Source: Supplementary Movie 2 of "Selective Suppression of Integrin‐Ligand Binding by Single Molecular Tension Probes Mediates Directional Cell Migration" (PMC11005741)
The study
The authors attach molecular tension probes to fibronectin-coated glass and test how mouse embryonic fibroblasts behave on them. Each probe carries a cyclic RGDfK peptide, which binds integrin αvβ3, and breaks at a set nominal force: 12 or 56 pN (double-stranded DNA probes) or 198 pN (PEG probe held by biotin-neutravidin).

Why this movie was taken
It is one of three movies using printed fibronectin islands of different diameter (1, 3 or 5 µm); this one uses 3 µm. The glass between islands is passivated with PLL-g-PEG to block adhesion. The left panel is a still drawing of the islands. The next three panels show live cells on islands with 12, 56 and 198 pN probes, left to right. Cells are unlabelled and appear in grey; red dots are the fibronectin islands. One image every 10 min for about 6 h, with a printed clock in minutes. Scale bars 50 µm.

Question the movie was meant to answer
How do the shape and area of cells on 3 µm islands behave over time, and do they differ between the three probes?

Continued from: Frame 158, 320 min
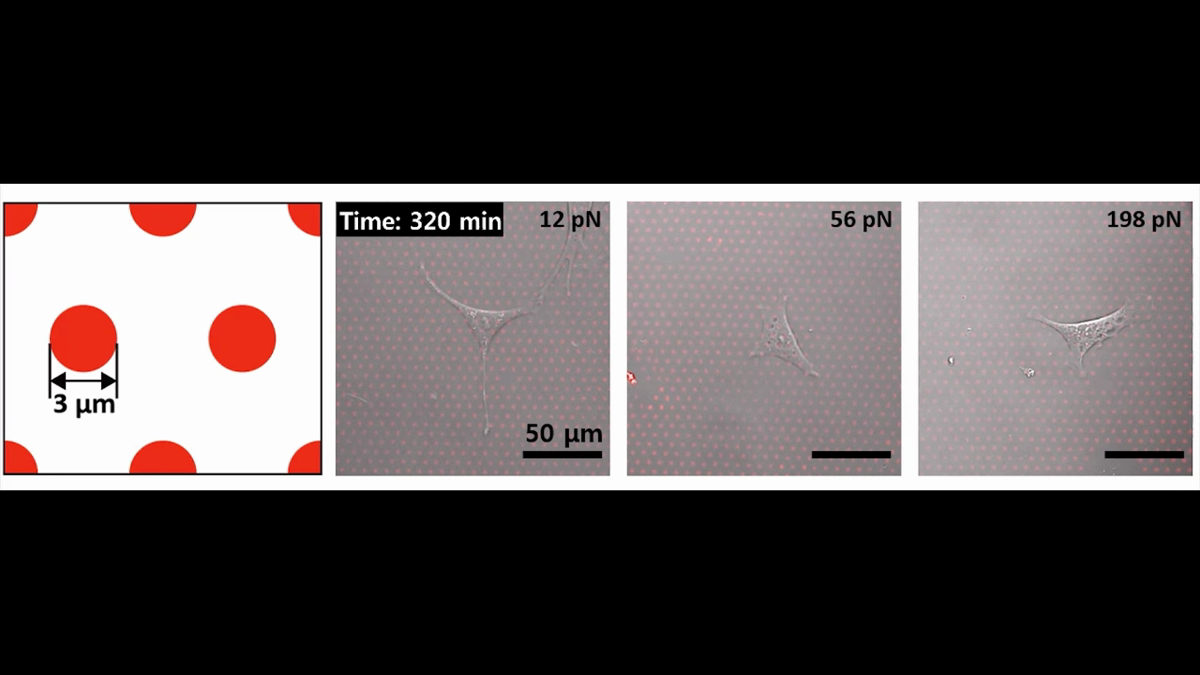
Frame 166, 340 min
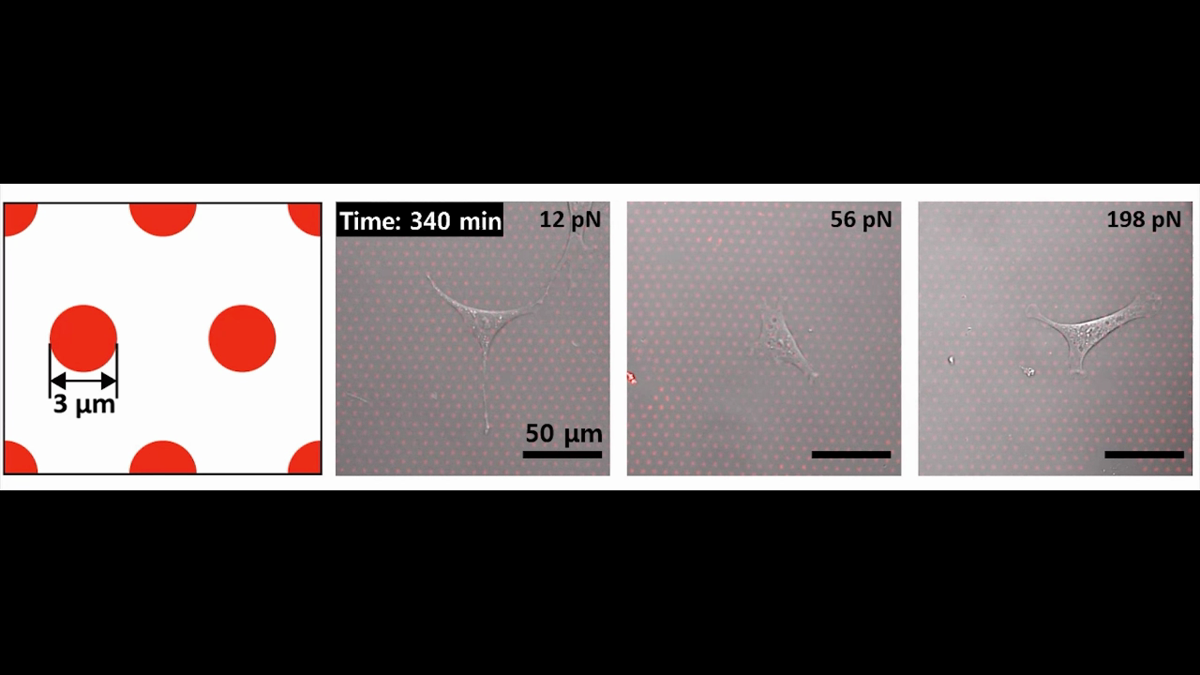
The 198 pN fibroblast is now filling its leading sheet and lengthening along its upper edge. The broad sheet at the advancing end moved only about 6 µm further, but granular cytoplasm pushed about 10 µm into its base, turning sheet into a long, tapered arm with taut, concave flanks. Actin-driven protrusion probably found islands first, and the cell body then flowed in behind. The flared tip at the opposite end holds and reaches slightly further, and the leg ends in a broad, flared foot, so reach rises more than area.

The 12 pN cell's tail tip has slipped inward by roughly 8 µm, back near the island it occupied at 310 min, while the lower tip holds. The neighbour's process has thinned and now appears to meet the side arm. The two may have joined, and pull through that contact could have helped shift the tail, but overlap alone does not prove a junction.

The 56 pN cell keeps its lower spike, but its sharp upper process has become faint and blunt, so that grip probably weakened. It has the shortest span of the three, although its area now resembles that of the 12 pN cell.

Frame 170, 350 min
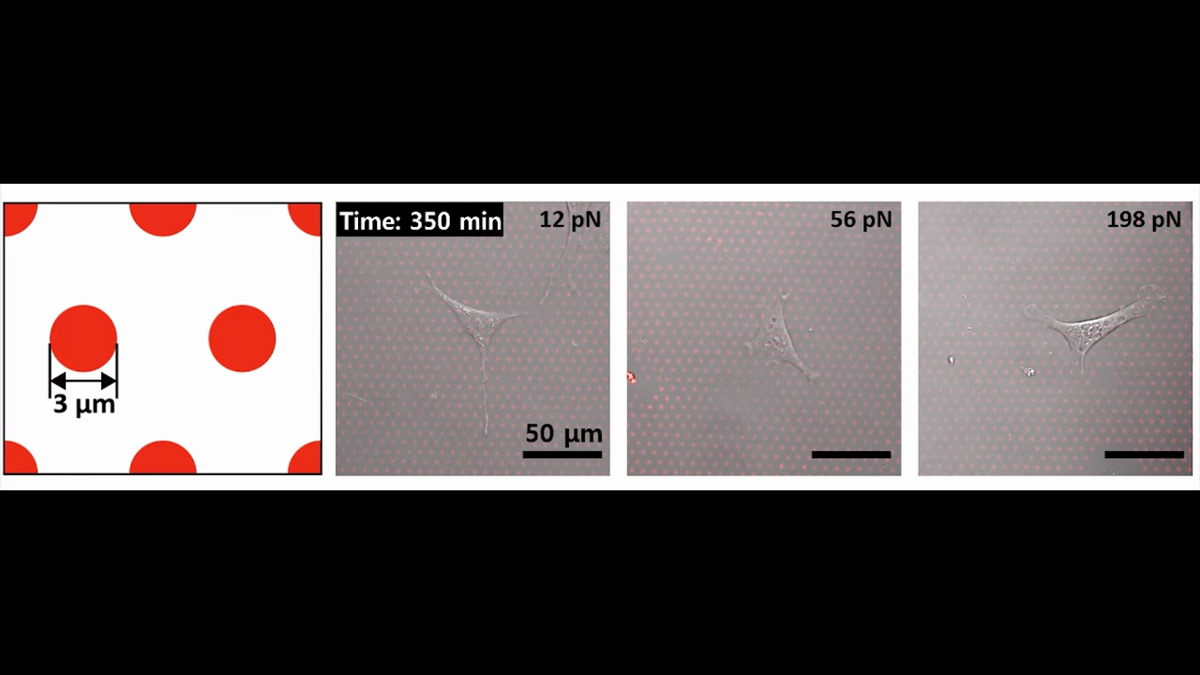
The 12 pN fibroblast has separated from its neighbour. Its side arm has lost the faint fan that overlapped the neighbour's process, leaving a gap of roughly 7 µm, while the neighbour's tip has hardly moved. The contact I raised at 340 min was therefore brief at most. The tail and lower tips nearly hold, and the granular body has shifted toward the tail, probably because contraction between those grips is now less opposed by the side arm.

The 198 pN cell is moving its contents onto its upper edge. Its leg has thinned to a faint strand without the broad foot, so that grip has probably weakened. The granular body has pushed further along the long arm, whose leading thin sheet persists and advanced another 2-3 µm, and the opposite process has widened. Lamellipodial growth there roughly offsets the lost leg, with no clear area gain.

The 56 pN cell has re-extended its upper process by about 6 µm to a small knob and regained its base corner, so the weakening at 340 min was temporary. All three now share concave, tapered outlines, without an order by rupture force.

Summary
Fibroblasts bridge passivated glass by protruding to islands, gripping through integrins, and contracting between grips. All three cells moved from compact or rounded to concave, tapered outlines, on different schedules.

The 12 pN cell was knobbly until about 60 min, gained corners by 70-110 min, and polarised around a long tail by 140-190 min. Its lower arm then stepped forward until 280 min, alternately flaring and sending out a thin point, leaving the cell about 110 µm long. The tail tip held one site until 280 min, then shifted between neighbouring islands.

The 56 pN cell stayed thick through repeated reshaping but slowly added contacts from about 100 min. It flattened fastest at 160-190 min and kept spreading until about 310 min, exchanging corners as it grew.

The 198 pN cell began as a rounded lamella about 30 µm across and became scalloped by 70 min. It released its lower flank at about 170 min while its top band widened into a sheet. By 260 min a taut upper edge dominated, with thin sheets at both ends; from 310 min the sheet at one end led a long arm that cytoplasm then filled.

Forces, adhesions and probe rupture were not visible.

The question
The movie answers this partly. Over about 6 h, cells on 3 µm islands became concave and few-armed (compare 0, 190 and 350 min). Outlines traced by hand, good to perhaps 10-15%, give these changes from first to last image. The 12 pN cell went from about 300 to 800 µm², and from 27 to 108 µm in span. The 56 pN cell went from about 170 to 850 µm², and from 21 to 58 µm. The 198 pN cell went from about 750 to 1,050 µm², after a peak near 1,300 at 310 min, and from 36 to 90 µm. Area therefore rose about fivefold for 56 pN and nearly threefold for 12 pN, but by less than half for 198 pN, which started spread. Reach outpaced area in the 12 and 198 pN cells, not in the 56 pN cell.

The cells differed: 12 pN gave the longest reach, 56 pN the latest spreading and smallest span, and 198 pN the largest area throughout. Neither span nor spreading time follows rupture force, and final shapes converge. One cell per probe and different starting states prevent a firm conclusion about probe effects.

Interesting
1. The longest arms formed on the weakest probe (190-350 min). In another fibroblast line, cells stayed spherical on 12 pN RGD tethers (PMC9719539), and on this study's uniform 12 pN surfaces one cell stayed round while probes were lost beneath it and another hardly moved. Coated fibronectin alone is therefore an uncertain rescue. Load sharing on islands, patchy exposed fibronectin or fibronectin secreted by the cell could explain it. The observation is firm for this cell, the cause uncertain. Block α5β1 or αvβ3 separately, test for exposed fibronectin, and image probe rupture on islands across many cells.

2. The 56 pN cell spread gradually for hours, with its steepest gain after several corners had persisted (140-190 min). Spreading may need a threshold number of simultaneous grips, but late recovery from rounding or mitosis could look similar. Confidence is moderate for the time course, low for its cause. Count paxillin-marked adhesions before flattening, track cell cycle stage, and vary island spacing.

3. Thin sheets crossed passivated glass with different fates in the 198 pN cell: one band withdrew (140-160 min), another widened and broke into island-associated corners (170-220 min), and a late sheet was filled by cytoplasm (310-350 min). Ligand capture may decide whether a protrusion survives; in other cells, bridging such gaps depends on the actin bundler T-plastin (PMC7511357). I am moderately confident. Track labelled actin, membrane and talin against island position, and test T-plastin loss or myosin II inhibition.

